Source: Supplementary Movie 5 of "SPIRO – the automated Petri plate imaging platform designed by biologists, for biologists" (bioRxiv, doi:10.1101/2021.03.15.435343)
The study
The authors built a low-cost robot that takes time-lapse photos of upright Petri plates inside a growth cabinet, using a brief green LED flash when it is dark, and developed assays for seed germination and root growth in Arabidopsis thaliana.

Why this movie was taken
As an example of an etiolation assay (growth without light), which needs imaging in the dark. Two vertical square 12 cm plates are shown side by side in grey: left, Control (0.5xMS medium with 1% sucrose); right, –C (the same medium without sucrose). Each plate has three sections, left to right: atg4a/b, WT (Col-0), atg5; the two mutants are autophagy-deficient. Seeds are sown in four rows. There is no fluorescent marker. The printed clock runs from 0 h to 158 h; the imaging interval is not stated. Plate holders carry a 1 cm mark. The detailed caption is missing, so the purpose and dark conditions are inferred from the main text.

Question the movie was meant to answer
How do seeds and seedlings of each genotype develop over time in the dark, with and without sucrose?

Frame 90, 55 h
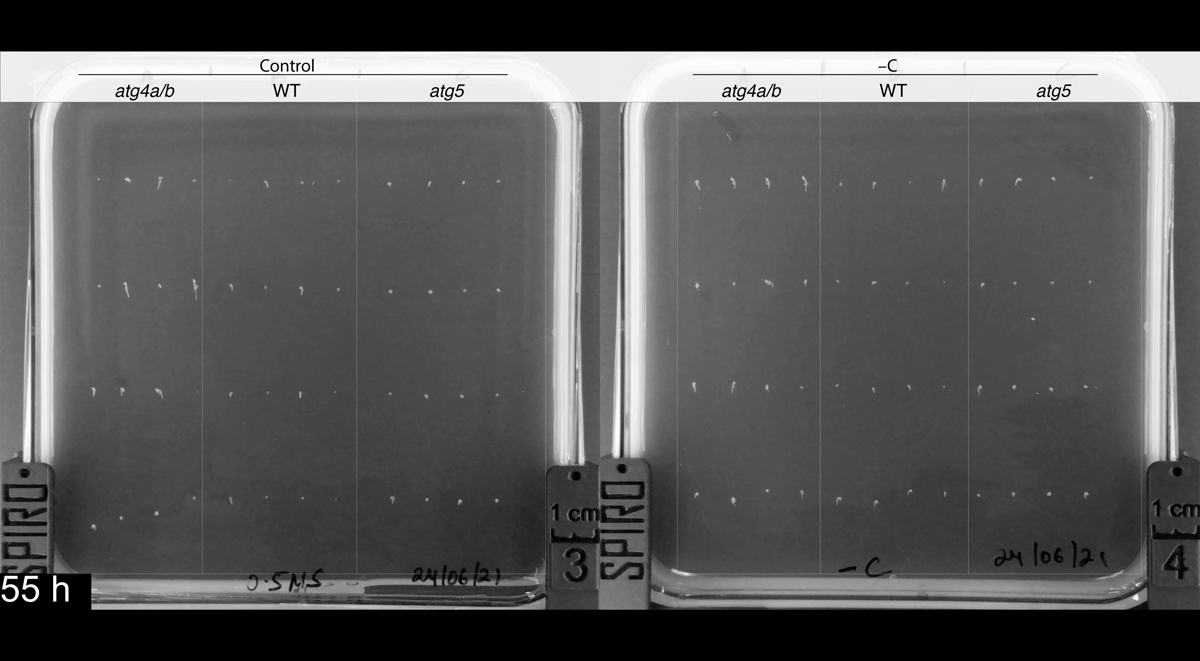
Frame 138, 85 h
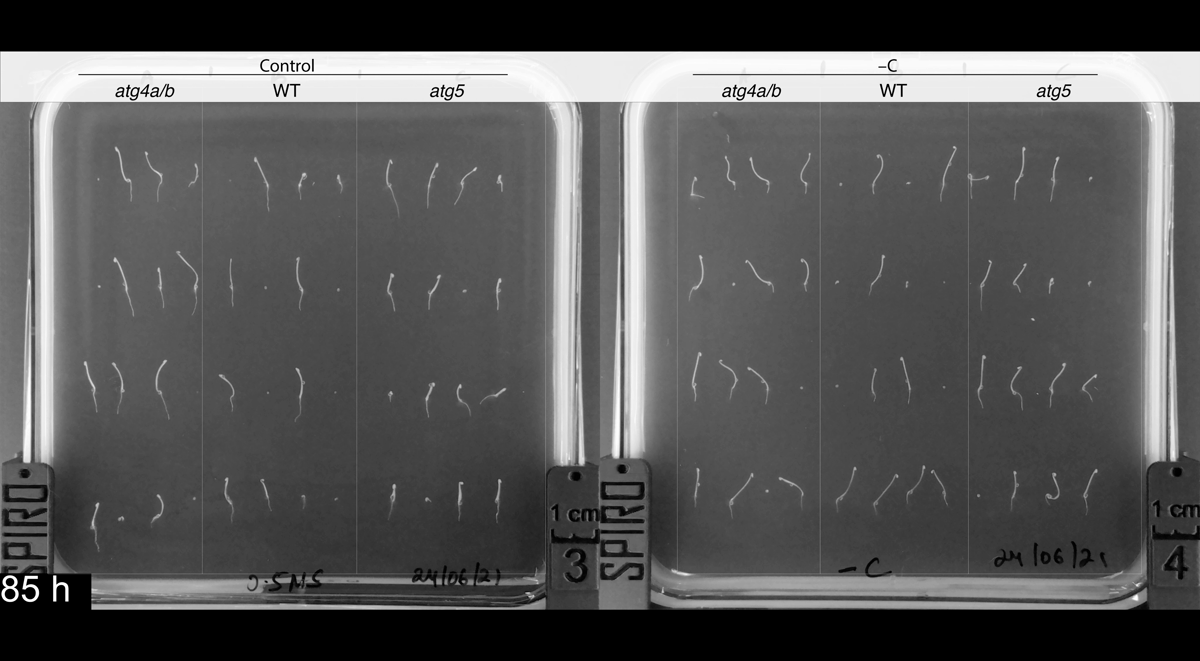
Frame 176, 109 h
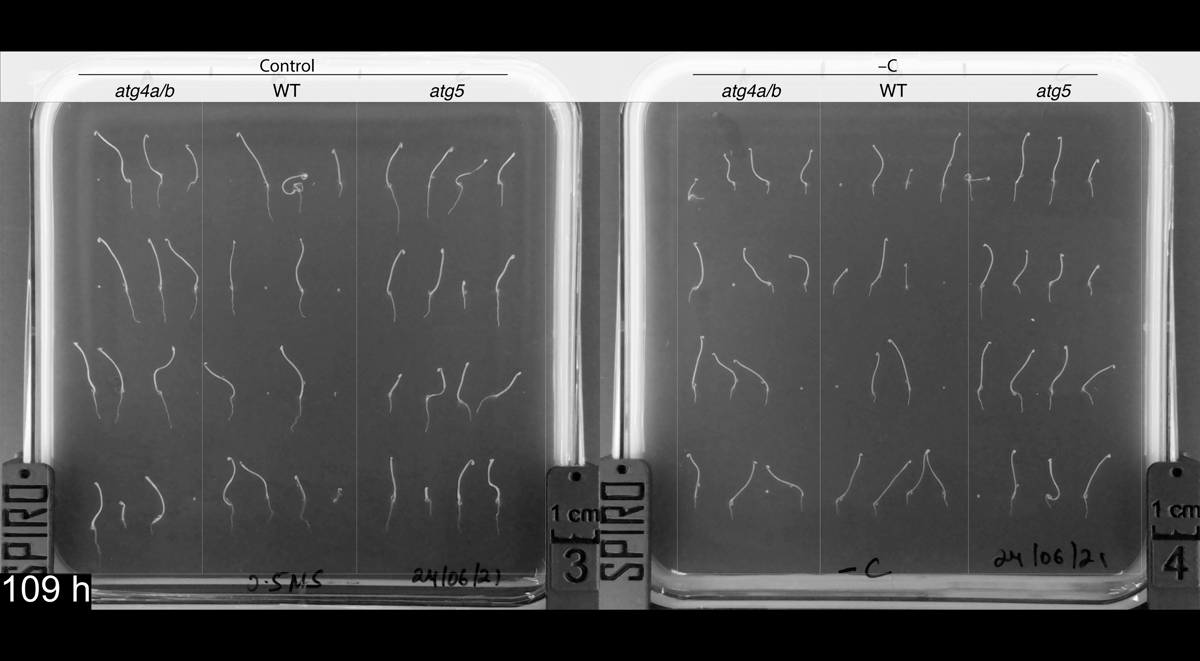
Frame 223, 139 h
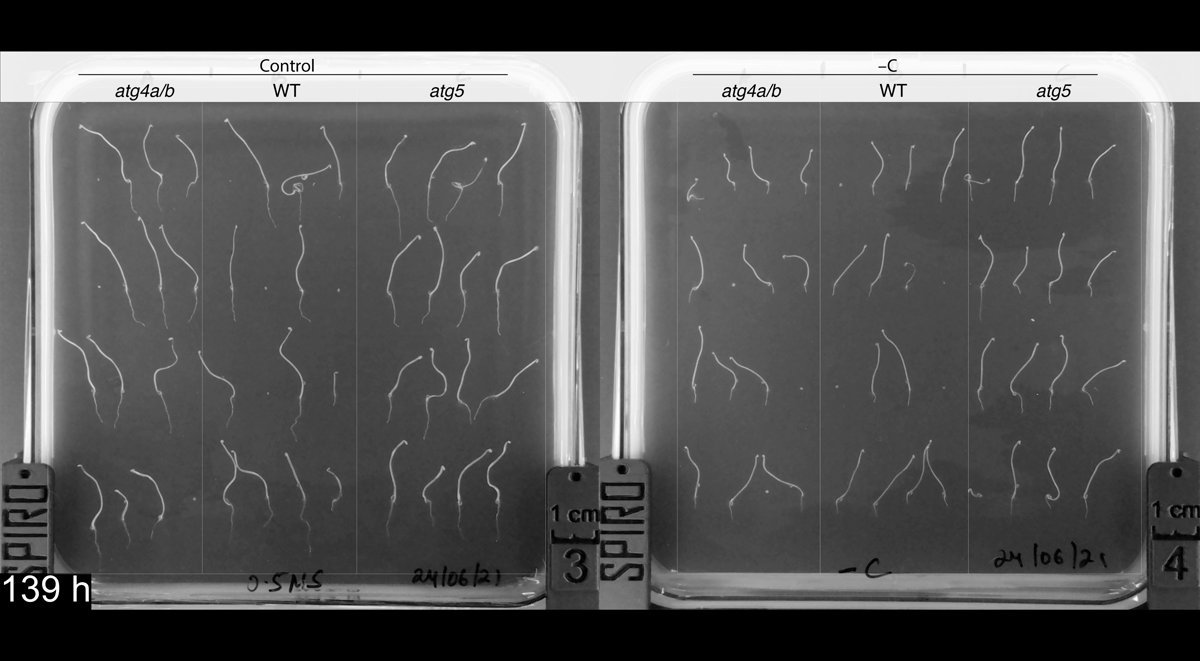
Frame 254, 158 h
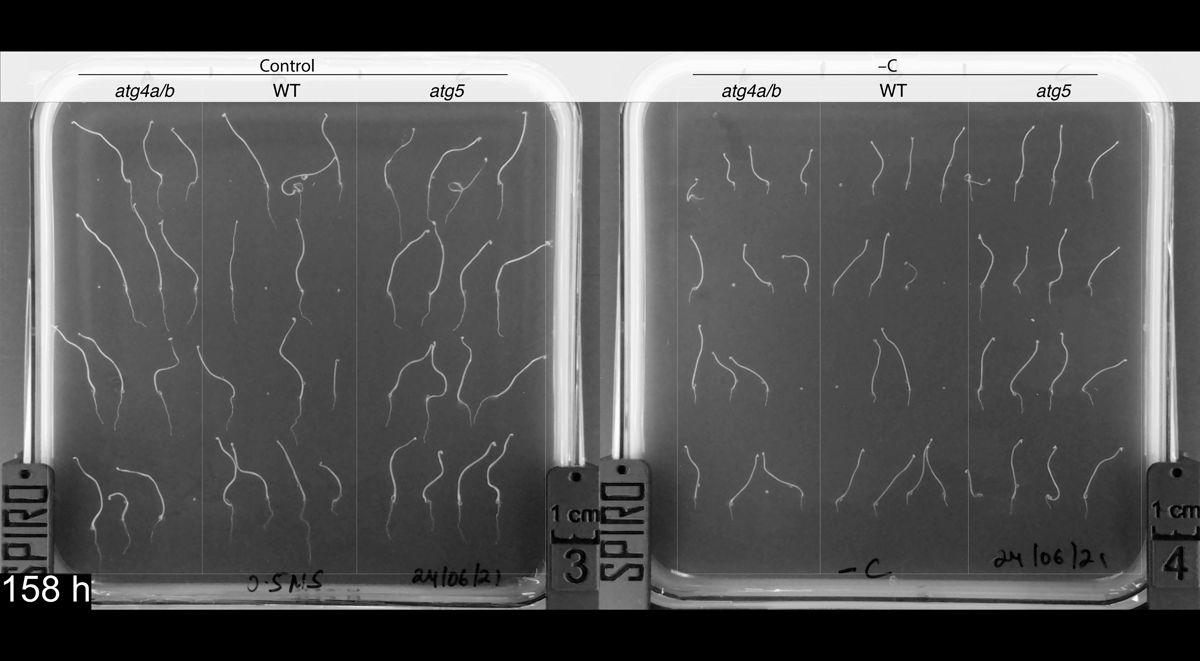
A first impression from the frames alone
Growth crossover: seedlings without sucrose look ahead early and fall behind later. At 63-72 h many seedlings on -C already carry hypocotyls, including the bottom-row wild type and top-row atg4a/b, while their counterparts on sucrose are often still short pegs. By 139-158 h the order has reversed. The earlier notes give 0.2-0.3 mm per hour early on -C against 0.15-0.2 on sucrose. The earlier reading stressed only the late benefit of sucrose. Other work shows that external sugar can delay germination and slow use of seed reserves, so sucrose may slow the start but lengthen the growth period. All three genotypes appear to share the crossover, so it probably does not need autophagy. With one plate per medium, a difference in temperature, moisture or handling could also explain it.

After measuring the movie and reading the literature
Sugar-plate seedlings start stems later, grow longer
On one plate without sugar, dark-grown thale cress seedlings began lengthening their stems about four hours sooner after the root tip emerged than on one plate with sugar, reached a similar top speed, then slowed earlier and ended shorter, in normal plants and in two autophagy mutants.

The design limits everything below: one plate per medium, never swapped, no osmotic control. The movie can show that the two plates differ; it cannot prove that sucrose is why.

The first reader saw that dark-grown seedlings without sucrose look ahead at 63-72 h and behind by the end. I followed all 96 seeds, separating growth above the seed (hypocotyl) from growth below it (root). The crossover is there. At 67 h the median hypocotyl is longer on -C in 3 of 3 genotypes (atg4a/b 2.4 v 1.6 mm, WT 1.0 v 0.3, atg5 0.6 v 0.3); at 150 h it is shorter in all three (10.4 v 16.6, 11.6 v 14.5, 12.2 v 16.2). By clock time the early lead is weak within each genotype (p=0.06 to 0.29), because germination is spread out.

The dull reading is that -C seeds simply germinated first. They emerged about 2 h earlier, not significantly. Timed from its own emergence, each seedling's hypocotyl reaches 2.2 mm after 17.5 h without sucrose (40 of 41 seedlings) and 21.9 h with it (40 of 40), with -C faster in 12 of 12 row-by-genotype blocks. This is the first reader's own refutation test, and the claim survives. All 28 combinations of definition and threshold agree in direction; measured from root growth rather than emergence the difference is weaker.

Peak hypocotyl rate is similar, about 0.32 mm/h, but comes about 10 h sooner on -C, and growth falls to half its peak about 12 h sooner. Roots do not differ to 16 h; then those on -C nearly stop. So the -C hypocotyl starts and slows earlier, rather than the whole seedling growing faster. The lead in total length is smaller and gone by 28 h. The late WT reversal rests on few clean seedlings. A warmer plate should also speed early roots, which counts against temperature; stray light remains possible.

Both mutants behave like WT, so autophagy is probably not needed, on the same proviso. Reserve use was not measured.

The source paper measures no hypocotyls here. It says sucrose represses germination and tabulates earlier mean dark germination on -C. The nearest study, PMC3100310, found in light with 3% sucrose that seedlings start late and overtake by growing for longer. PMC8706690 shows only the later benefit of 30 mM sucrose, at 5 days in darkness. What is left is a new case of a known pattern: darkness, lower dose, autophagy mutants, and a delay placed after emergence. Swapped replicate plates, a sucrose series and mannitol would settle it.

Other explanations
(1) Only earlier germination on -C. For: medians 2.2 h earlier here (n.s.), and the paper's own dark means are earlier on -C (WT 48.7 v 56.6 h); unaligned times differ only weakly per genotype. Against: the difference persists after alignment and in emergence-matched subsets. About 5% as the whole explanation; about 60% as a small part of the raw lead.
(2) Plate effects: position, temperature, moisture, stray light. For: unreplicated plates in holders 3 and 4; the paper admits light leaking through bottom vents; water displaced some seeds on the control plate. Against: warmth should speed roots too, and they did not differ to 16 h; the difference is in all 12 blocks. Stray light restraining hypocotyls on one plate is not excluded. About 25%.
(3) Osmotic effect or gel properties rather than sugar itself. For: no mannitol control. Against: 1% is mild; mannitol did not reproduce the germination delay in PMC3100310. About 15% as the route by which the medium acts.
(4) Measurement: contrast, seed sliding, roots pushing the seed. For: total-length differences (0.65 mm at 16 h, 0.85 at 20 h) are smaller than hypocotyl differences (0.7 and 1.2 mm), so a few tenths of a millimetre could be sliding or root allocation. Against: total length, strips, 28 of 28 threshold combinations. About 3% as the whole explanation.

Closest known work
NEAREST, opened: PMC3100310, PIF genes and sucrose. SAME - sucrose causes an early developmental delay (hook about one day later), prolongs hypocotyl elongation with a modest rate gain, and treated seedlings overcome the delay; mannitol does not delay germination. DIFFERENT - 3% sucrose, short-day light, no alignment to each seed's radicle emergence, no autophagy mutants. LEFT AS NEW: the same pattern in darkness at 1% sucrose, with the delay placed after emergence, and present in atg5 and atg4a/b. 
PMC8706690 (opened): 30 mM sucrose lengthens hypocotyls of dark-grown seedlings at 5 days through TOR and brassinosteroid signalling; same dose and darkness, but endpoint only, so an early lead without sucrose would be missed. 
PMC11572307 (opened): sugars induce ethylene in dark-grown seedlings; a possible lead for early restraint; no hypocotyl kinetics in the passages read. 
PMC10095960 (passages read): reserve-derived sucrose and etiolated hypocotyl length; no time course with and without sucrose found there. 
PMC6110359 (not opened, abstract opening only): sucrose-induced hypocotyl elongation and KIN10. 
PMC8999498 (not opened, abstract opening only): atg mutants and excess sucrose in roots.

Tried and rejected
Germination timing alone as the cause: rejected by alignment and emergence-matched subsets. General growth speed-up on -C: not supported, as root length does not differ to 16 h. A higher peak rate on -C: not found (0.317 v 0.315 mm/h). Contrast or anchor artefact: rejected as the whole cause by total length, threshold sweep and strips. Mean lengths after 120 h dropped for medians because crossing seedlings give false long paths. A first multiprocess segmentation gave no output and was rewritten. Other movies opened carry no sucrose contrast.

